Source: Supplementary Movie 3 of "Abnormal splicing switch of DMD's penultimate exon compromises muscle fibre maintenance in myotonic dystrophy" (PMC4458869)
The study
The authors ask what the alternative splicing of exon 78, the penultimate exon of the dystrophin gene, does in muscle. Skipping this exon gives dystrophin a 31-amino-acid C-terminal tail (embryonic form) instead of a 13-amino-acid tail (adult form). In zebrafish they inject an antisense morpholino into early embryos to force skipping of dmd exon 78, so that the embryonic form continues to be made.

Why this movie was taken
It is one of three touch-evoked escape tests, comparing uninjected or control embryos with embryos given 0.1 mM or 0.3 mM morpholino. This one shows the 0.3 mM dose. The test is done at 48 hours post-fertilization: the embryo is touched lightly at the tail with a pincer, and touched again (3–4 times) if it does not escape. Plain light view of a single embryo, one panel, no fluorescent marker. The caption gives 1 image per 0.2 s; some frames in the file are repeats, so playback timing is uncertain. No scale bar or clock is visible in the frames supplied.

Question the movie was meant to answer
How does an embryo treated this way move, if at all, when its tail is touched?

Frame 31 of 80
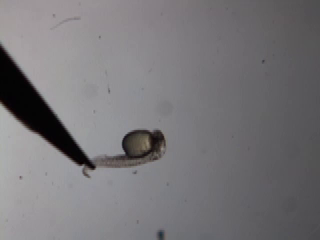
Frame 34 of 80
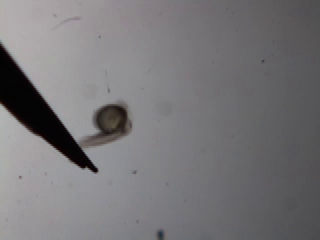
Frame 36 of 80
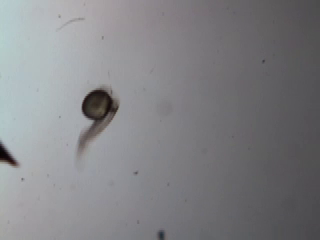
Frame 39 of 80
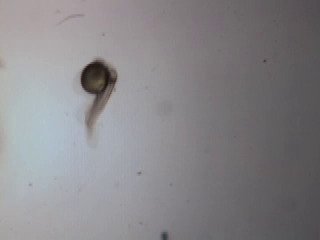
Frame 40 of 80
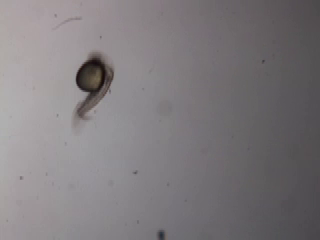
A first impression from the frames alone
The tail hook opens during movement and re-forms at rest, so it is an elastic set posture and not a rigid bend. The notes call the hook a fixed curvature. In frames 36-39 and 43, however, the tail is nearly straight or only gently curved, and it reaches clearly farther from the yolk than the hook does before touch or after the bout. Rolling alone does not easily explain this: turning a rigid hook cannot make its tip look farther from the yolk than it really is, unless the resting view was strongly foreshortened. The tail therefore probably uncurls and then returns to a preferred dorsal bend by frame 50. Early opening could come from drag or the pincer's wake. The opening in frames 43-45 comes with the pincer gone and specks steady, so muscle or drag from the tail's own stroke is likelier. A compliant hook points to altered resting balance (notochord, axial tissue strain, dorsal versus ventral muscle tone) and not to fused or scarred tissue.

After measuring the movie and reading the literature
Hooked fish tail looks unbent while swimming
In one strongly affected zebrafish embryo, the hooked tail tip looks opened out during a feeble touch-evoked swim and hooked again once the fish stops, so the hook is probably flexible, although a single camera view cannot fully rule out a stiff hook seen at a different tilt.

Two limits come first. There is one hooked embryo, one bout and one camera, and my test of a stiff hook did not rule it out: a random-view model finds stiff shapes that fit both rest and movement if the tail is tilted about 31 deg at rest. The cause of the bend was not tested at all.

What is seen is clear. At rest the tail tip bends 106-132 deg from the trunk in 26 of 26 distinct pictures. During the bout the measured bend is 20-66 deg in 8 of 8. Reach from yolk to tail tip rises above every rest value in only 4 of 8 bout pictures (37, 42, 43, 46); in the other four it does not. Frame 46 is the strongest: 70-72 px at all thresholds, pincer gone, specks steady. In the next distinct picture, frame 48, reach is 61 px and the hook is back, and it stays for all 22 later distinct pictures. Frames 36-39 are weaker because of blur, pincer wake and dish movement. Frames 40 and 45 hold both a dark bent tail and a faint extended one, so the first reader's simple 'opening' is really beating between shapes. Repeats, blending and interlacing do not explain it.

A flexible hook is my preferred reading, at about 80%. The head is no shorter before touch than in the bout, which speaks against a strong whole-body tilt then, and a fish resting on its yolk has little room to drop its tail far. Against it, head extent shortens between frames 46 and 48, the trunk turns 14 deg, and the projected midline is longer in the bout. Some change of view is therefore mixed in, and the true opening angle is unknown.

Whether the bend returns by passive recoil or by muscle tone, and whether stroke drag or muscle opens it, cannot be told. 'Elastic', notochord and muscle-balance explanations remain inference, and nothing here separates dystrophin effects from morpholino toxicity.

Neither other movie can test repetition. The paper describes twisted tails and trembling, and Fig. 2c prints extended-tail moments without comment. The nearest other paper I opened, on manganese-treated larvae, reports curved spines straightening over days. What is left as new is a small one: a measured hook-open-hook sequence in a single embryo. Two-view high-speed film, with and without tricaine, would settle it.

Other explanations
1. Stiff hook seen at another roll or tilt, or carried by a flexing trunk: about 17%. My random-view model found 1,179 geometries fitting both rest and bout, 462 of them with trunk projection equal within 8%. For: midline and head extent changes above; the paper calls tails 'twisted'. Against: tilt of about 31 deg needed, and no head shortening before touch.
2. Motion blur alone: about 3%. It clearly affects 36, 37, 39, 42 and 43; it does not explain frame 46, whose reach is stable at 70-72 px over all thresholds.
3. Pincer contact or wake opens the tail: likely contributes in 34-39. Fig. 2c panel 4 shows an extended tail with the pincer at its tip. Unlikely in 42-46, with the pincer gone and specks steady.
4. Opening by muscle versus drag of the tail's own stroke: not separable.
5. Closing by passive recoil versus dorsal tone: not separable without tricaine.
6. Slow viscoelastic settling after frame 51: not claimed, as trunk direction drifts about 6 deg and outline area falls about 3%.

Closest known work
Nearest opened: PMC4458869 (source): same embryo type, twisted tails, trembling and a printed extended tail; left as new is only the measured change from hook to open and back in one bout.
PMC4213728 (passages opened): manganese-treated larvae with curved spines become straight in several cases after 48 h washout; reversible, but over days and with a different cause.
PMC8354755 (passages opened): curved utr4-crispant tadpoles show long-axis rotation when swimming, which supports the roll rival; cites dorsal muscle contraction as a proposed cause of axis straightness; unbending not tested.
PMC12180146 (passages opened): tail curvature of sapje mutants in escape swims; no resting hook in those passages.
PMC4633184 (passages opened): immobilised sapje larvae; fibre waviness, no tail hook.
Not opened (openings only): PMC7481021, PMC8099186, larval fish bending mechanics. None found that reports a curled morphant tail opening and re-forming within a bout.

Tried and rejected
Rigid-hook exclusion by reach alone (first draft) was too strong: the model in a check admits rigid solutions, so it was withdrawn. The claim that the head looks the same in 46 and 48 was wrong: its extent shortens from 26 to 24 px. Midlines for frames 24-25 first followed the pincer and were redone with it masked. Automatic kink position and kink-to-tip length were unstable in the bout (5-25 px) and are not used. Blending and interlace were tested and not supported. Post-bout viscoelastic creep was not claimed. Nine searches found no direct precedent; the search matches titles and abstracts only, so absence is weak.

